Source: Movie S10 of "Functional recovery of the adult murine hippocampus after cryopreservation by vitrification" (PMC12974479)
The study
The authors load adult mouse brain slices with a cryoprotectant mixture called V3 (dimethyl sulfoxide, ethylene glycol, formamide, polyvinylpyrrolidone), cool them to cryogenic temperature, rewarm them, and examine the tissue. They vary the final V3 concentration and the rewarming method.

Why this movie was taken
It is one of a series of rapid rewarmings at different V3 concentrations. A C57BL/6J mouse brain slice (protocol: horizontal, 350 µm, containing hippocampus) was loaded with 58% w/v V3, cooled, then rewarmed by covering it with V3 solution at -10 °C (65% w/v in the caption; the main text gives 52% for the standard protocol). Single-panel stereomicroscopy, lit from behind, no fluorescent marker or stain described. In the paper, tissue that looks dull and opaque is read as containing ice, and transparent tissue as ice-free. The slice lies on a polyester mesh (mesh size 74 µm). No printed clock or scale bar; frame interval not given; many frames are repeats.

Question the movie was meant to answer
Is there any visible sign of ice in the slice, from cooling or during rapid rewarming, at this V3 concentration?

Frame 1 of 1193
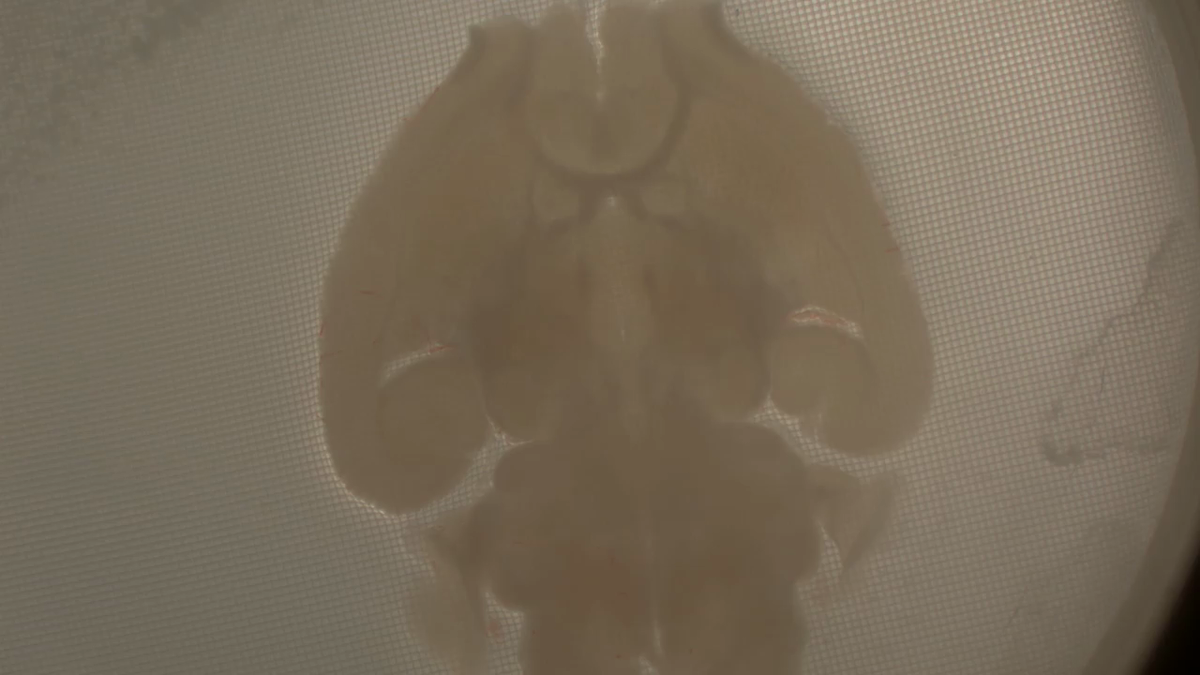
This horizontal mouse brain slice keeps its whole architecture: cortex around the outside, a thick brainstem behind, and on each side a curled hippocampal region beside a bright slit, probably the lateral ventricle. Myelinated tracts scatter more light than grey matter, which likely explains the dark U-shaped commissural band near the front. Reddish flecks are probably blood left in vessels or choroid plexus.

In life, neurons and glia depend on intact membranes and ion gradients, which ice crystals can rupture directly or by concentrating the remaining solutes. Loading with V3 replaces much of the tissue water and raises viscosity, so that on cooling the remaining liquid can arrest as a glass and metabolism stops. Rewarming is a second hazard: above the glass transition, molecules regain mobility and small nuclei can grow into ice before the tissue passes its melting point. The movie tests whether 58% V3 prevents both.

At this moment the slice is dim but partly translucent; its internal anatomy shows, although the mesh is hardly resolved through it. I see no discrete white or black opaque patch that would indicate local ice, but a uniform dullness cannot yet be separated from normal scattering by thick tissue. The frame alone does not reveal its temperature, or whether it is already vitrified.

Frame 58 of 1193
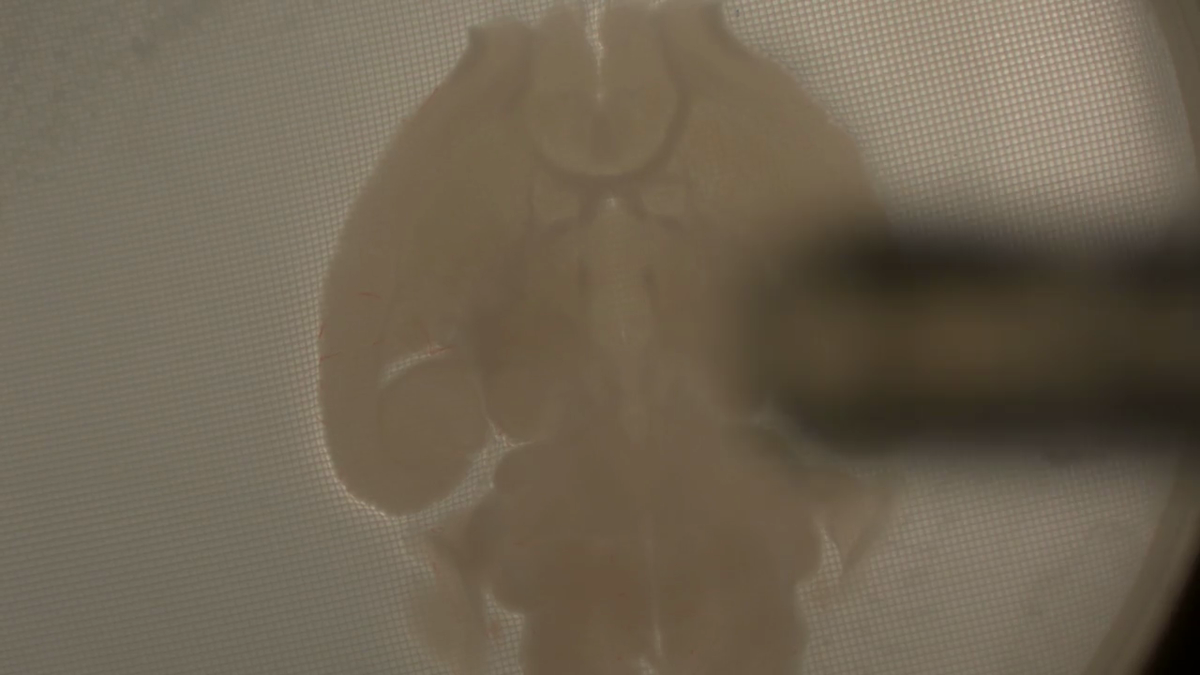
The slice holds steady, probably still at its cold storage temperature, while the rewarming step is prepared. Cortex, hippocampal regions and tracts keep the same translucency and outline until a blurred tube, probably the pipette carrying the V3 solution, comes in over one hemisphere. No opaque patch appears or spreads in the tissue beforehand, so no visible ice is growing. That stillness is what an arrested glass would show, but a stable cold liquid or ice formed earlier would also stay unchanged.

The dark band is the tube's shadow, not tissue turning opaque. It hides much of that side, including its hippocampal region, while the opposite hippocampal region remains readable and unchanged.

No fluid leaves the tube yet, so the tissue has not been tested by warming. Once solution touches it, heat should cross 350 µm in roughly a second, judging by the thermal diffusivity of watery material. That would leave little time for nuclei to grow between the glass transition and melting.

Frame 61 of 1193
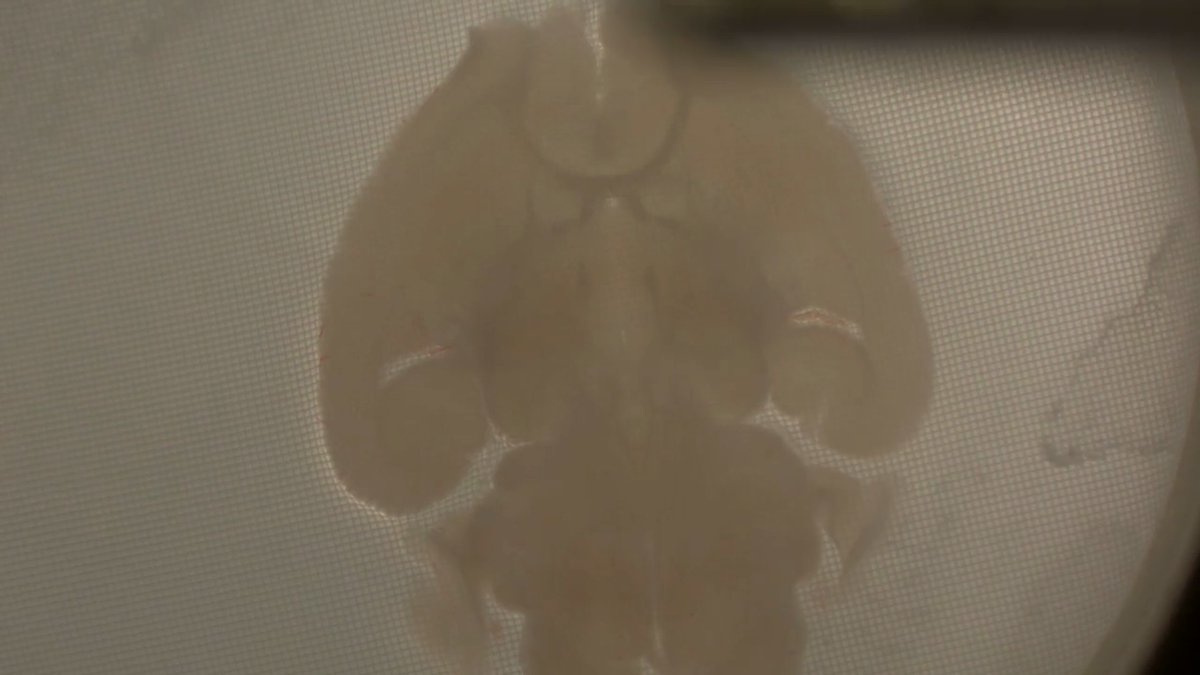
The slice stays cold and unchanged, with no visible ice, because the tube has moved over it without releasing V3. As the tube shifts from one hemisphere to the front of the brain, the hidden cortex and hippocampal region reappear with the same translucency as their untouched counterparts, which supports reading the dark band as an obstruction and not as tissue turning opaque. Both ventricular slits stay open, with reddish material in them that is probably choroid plexus or blood.

Short reddish flecks stay fixed in the opposite cortex, several of them running inward from its outer surface. Blood trapped in small penetrating vessels would look like this, and their fixed position argues that no liquid is yet washing over that side.

A jagged line on the mesh beside the slice could be frost, the edge of a dried or frozen film, or a crack in glassy solution. It does not advance. Since warming has not started, this interval says only that the cold tissue carries no coarse, light-scattering ice; very fine ice remains possible.

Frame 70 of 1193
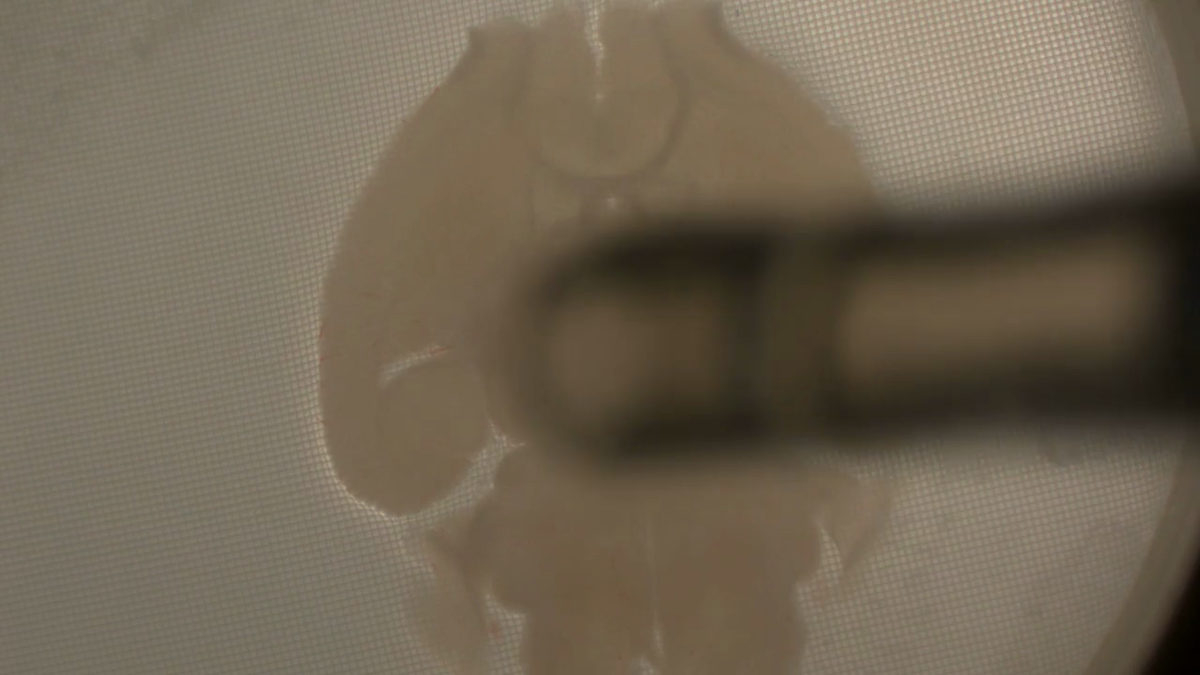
The slice still shows no visible freezing as the probable pipette moves from the front of the brain to its centre. The newly exposed frontal cortex matches the opposite side in translucency, and the other hemisphere's hippocampal region keeps its outline with no white or dark patch. Ice spreading through these regions would scatter light between the crystals and the surrounding solution, and none is seen. The deep tissue between the hippocampi and the nearer hippocampus are now hidden, so nothing can be said about them.

The U-shaped commissural band looks fainter at the latest moment, while the whole view brightens around the tube. The tube alters the lighting, so I would not read this as myelinated tissue clearing.

The jagged line on the mesh stayed in place until the tube covered most of it, so it is not an advancing ice front. The tube has released no fluid, so the tissue is probably still cold.

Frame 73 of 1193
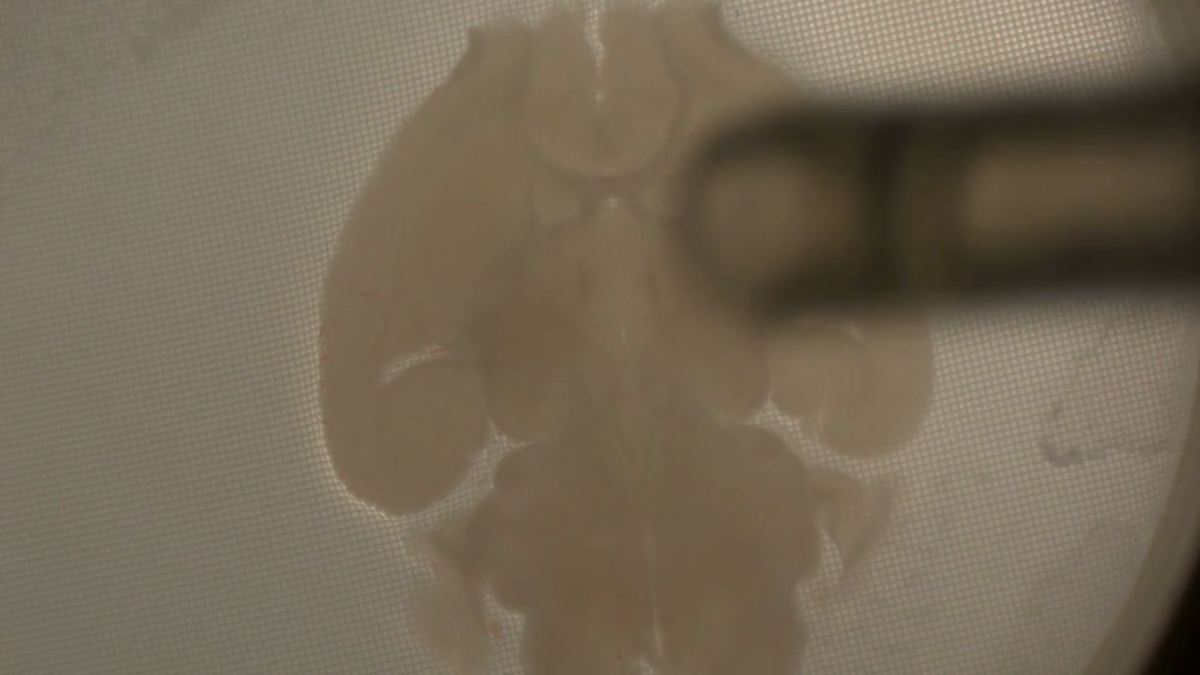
The slice still shows no clear sign of ice, and its deepest regions can now be checked. As the probable pipette withdraws from the centre toward the front of one hemisphere, the thalamic region and most of the nearer hippocampal region reappear with their borders intact and no white, spreading patch. Cortex and brainstem look unchanged.

A soft-edged, duskier area lies in the deep tissue beside the opposite hippocampus. It was there before the tube arrived, with a partner on the other side and almost the same contrast against the midline, so it is not a response to anything the tube did. Myelinated fibres scatter light strongly, and a paired dark zone between thalamus and hippocampus fits a fibre mass such as the internal capsule or cerebral peduncle better than local ice.

The commissural band is readable again, so its earlier fading was probably a lighting effect of the tube and not clearing tissue. The jagged line on the mesh is also back in place. The tip still holds its fluid, so the slice has not been rewarmed.

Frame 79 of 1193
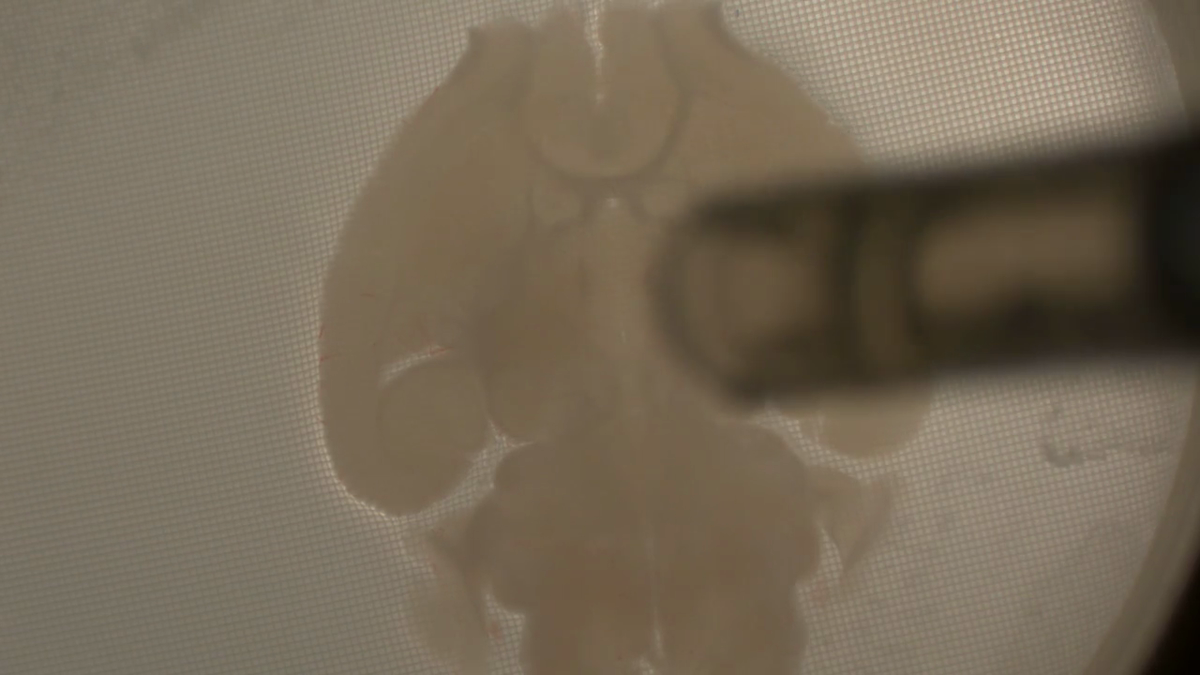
The slice still shows no growing ice, and the hippocampal region nearer the probable pipette has now been checked almost completely. While the tube stayed forward, this region showed its curled outline, its ventricular slit and the reddish material there, probably choroid plexus or blood, with no white or opaque patch. The tube then swung back over most of it, and the frontal and lateral cortex it uncovered matches the other hemisphere.

The dusky area in the opposite deep tissue keeps the same strength relative to the midline and does not spread. Any apparent fading follows the general brightening of the view around the tube, not a change in that tissue. A fixed contrast fits myelinated fibres and gives no support to local ice growing or melting.

The jagged line on the mesh has not advanced. No V3 has left the tip, so the tissue is probably still cold.

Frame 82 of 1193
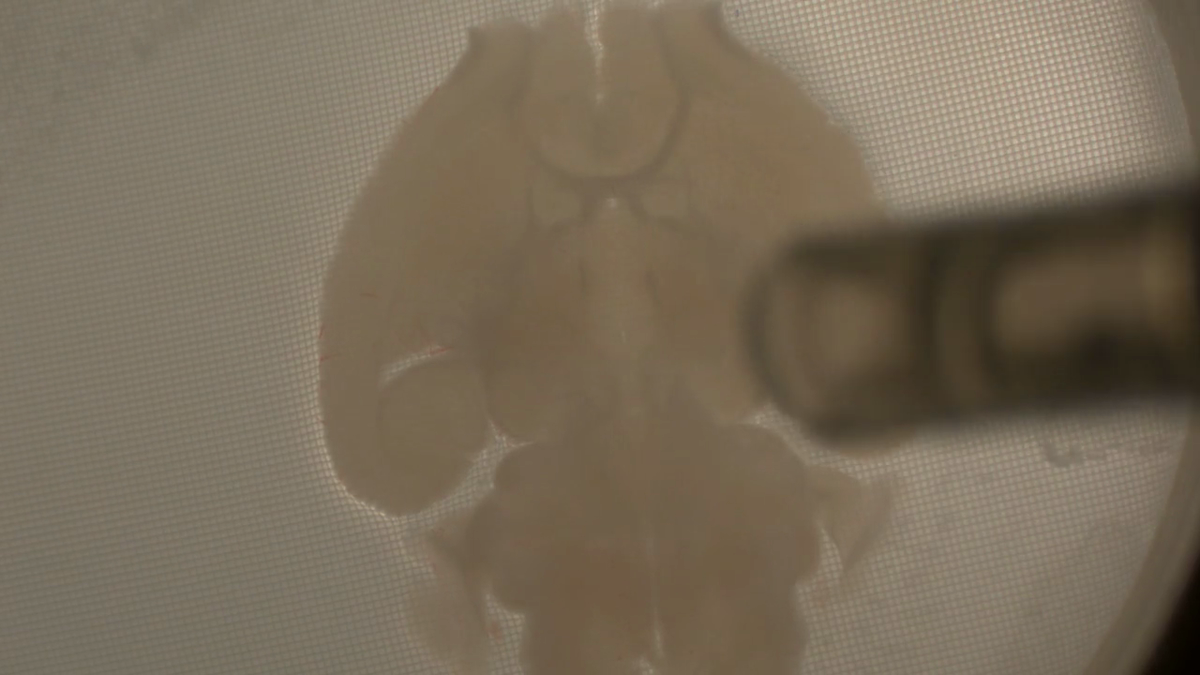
The slice still shows no growing ice, and more of its deep tissue can now be compared side to side. As the probable pipette draws back toward the lateral edge of its hemisphere, it uncovers most of the thalamic region on that side, where no white or spreading opaque patch appears. The two halves match well: a thin dark line flanks the paler midline on each side, probably a paired fibre bundle, and the small pale areas behind the commissural band are also paired.

Duskiness is present on both sides beside the hippocampus. Where the tube clears it, the nearer zone has the contrast it had before the tube came in. That pairing and constancy favour myelinated fibres over local ice.

The hippocampus and lateral cortex under the tube cannot be judged. No fluid has left the tip, so everything seen so far describes cold tissue and not yet its response to warming.

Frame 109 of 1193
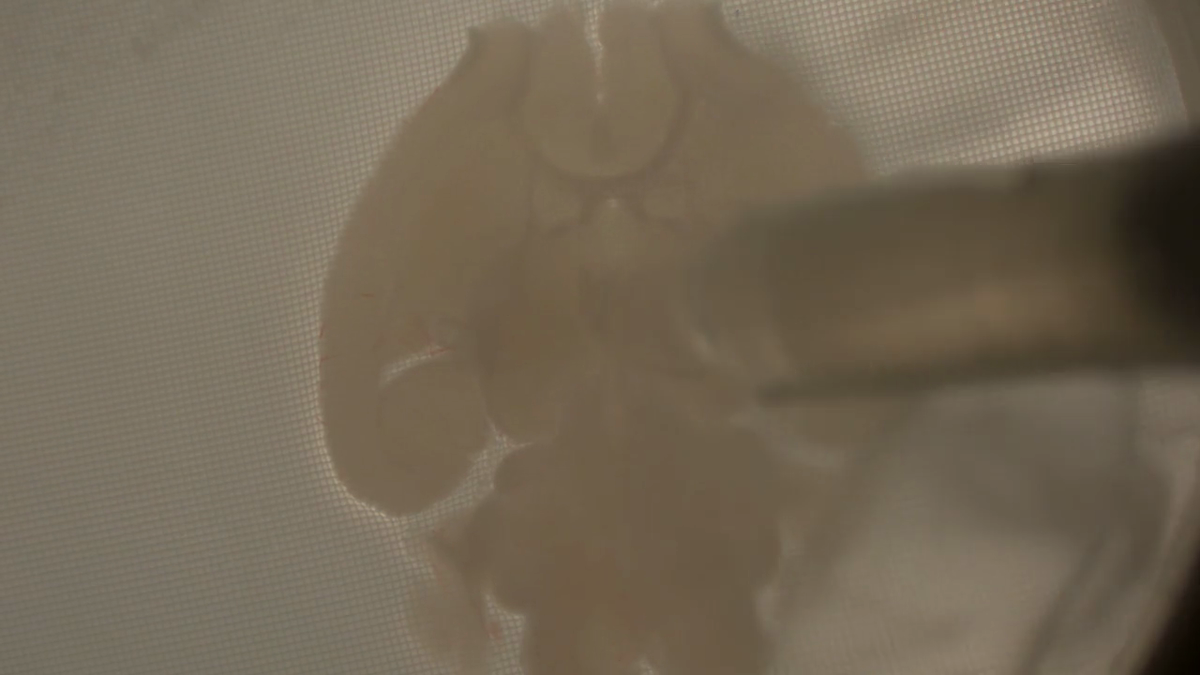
The slice now meets the V3 solution, so its rewarming probably starts here. A drop bulges from the pipette tip over the midbrain and thalamic region, then liquid spreads with a rounded front across the nearer hemisphere and onto the mesh on both sides of the pipette. The stillness before this describes cold tissue; warming is tested only from now on.

Heat should be entering this half first, letting its molecules regain mobility. Thalamus, midbrain and brainstem edges on the wetted side lose sharpness, but no white or dark opaque patch grows inside them. The mesh beyond the tissue blurs as well, so the uneven liquid surface, and probably cold and warmer V3 mixing, explain the haze better than ice in the tissue. Fine ice beneath it cannot be excluded.

The far hemisphere, where the mesh stays crisp, keeps its hippocampal outline and translucency, and probably has yet to be covered. It is a useful comparison, but not yet a test of warming.

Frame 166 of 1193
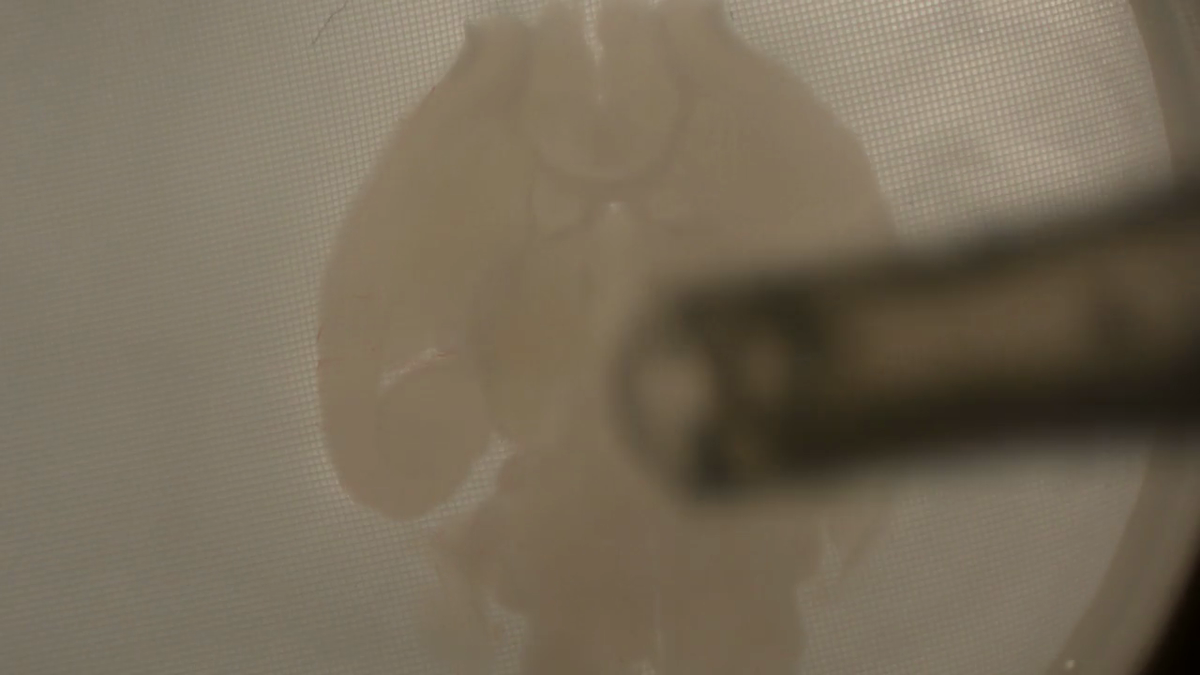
The whole slice has now met the V3 solution, so both hemispheres should be warming. The liquid edge crosses the midline, sweeps over the far cortex and hippocampal region, and runs onto the mesh beyond. A sharp border travels with it, pale behind and dusky ahead. The dusky strip is the unusual part: uncovered far cortex first drops from about 0.90 to 0.79 of the brightness of the mesh beside it, then returns to about 0.93 once covered. The hemisphere's outline also bulges sideways for a moment. The sloping liquid surface bending light explains both better than ice forming and melting, and the same dusky strip runs ahead of the liquid in a companion slice loaded with 59% V3 and described as free of ice from cooling. So the lightening is mostly a recovery, not tissue clearing of ice.

Once covered, the far hemisphere matches the near one. The haze over midbrain and brainstem has largely cleared, and contrast is low throughout the deep tissue, as expected under freshly mixed liquid. Cortex, commissural band and far hippocampal outline persist, with no opaque patch left behind or growing.

A speckled patch on the bare mesh, away from the tissue, vanishes under the V3. It was probably frost or frozen film. The withdrawing pipette still hides part of the thalamus and near hippocampus, and the tissue's temperature remains unknown.

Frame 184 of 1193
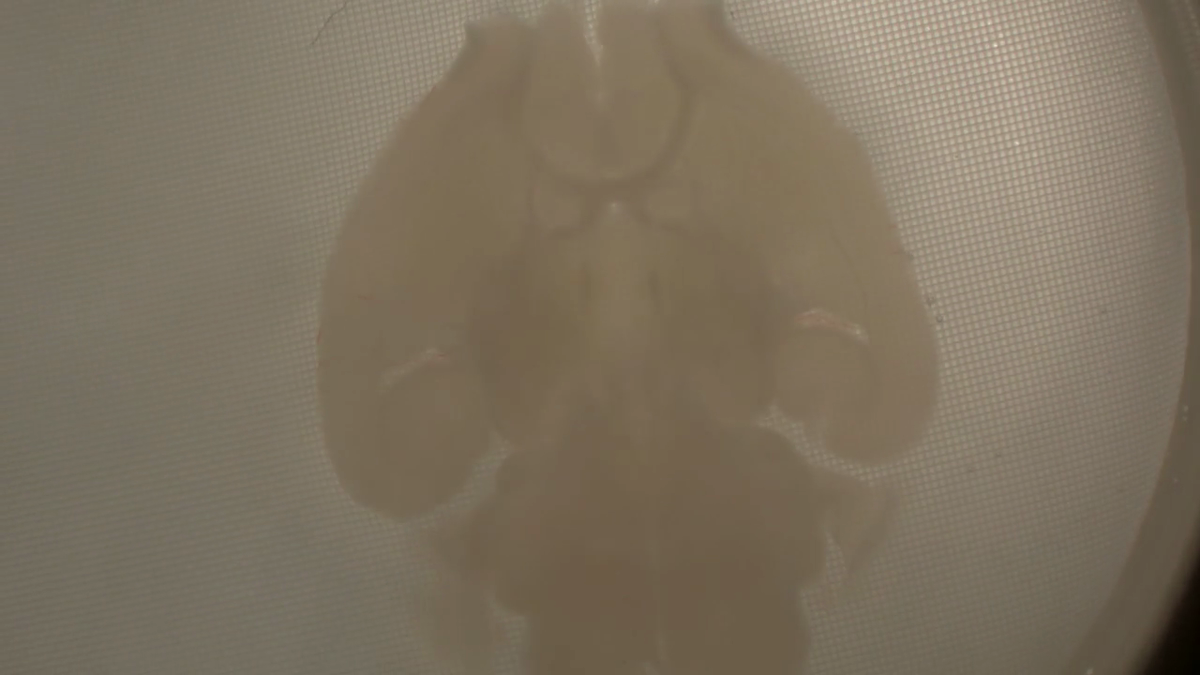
The slice is now fully covered and probably warming throughout, and no ice is visible in either hemisphere. With the pipette gone, the near hippocampus shows its curled outline and bright slit, matching its counterpart, and cortex and commissural band remain translucent.

The liquid is still settling: specks drift beside the lateral cortex, and wavy streaks over the neighbouring mesh fade until it is crisp. This probably reflects V3 of different temperature or concentration mixing, and not ice melting in tissue. The jagged line on that mesh is gone now that V3 covers it, as expected of frost or a frozen film outside the tissue.

The paired dusky zones beside the thalamus, weak just after the liquid arrived, regain contrast as the view sharpens, toward but not beyond what they had before wetting. This symmetry, and the darker brainstem, fit dense myelinated fibres scattering light. Such tissue might also load V3 more slowly and so favour ice, which symmetry alone cannot exclude; whitening or darkening beyond the original contrast would be the warning sign.

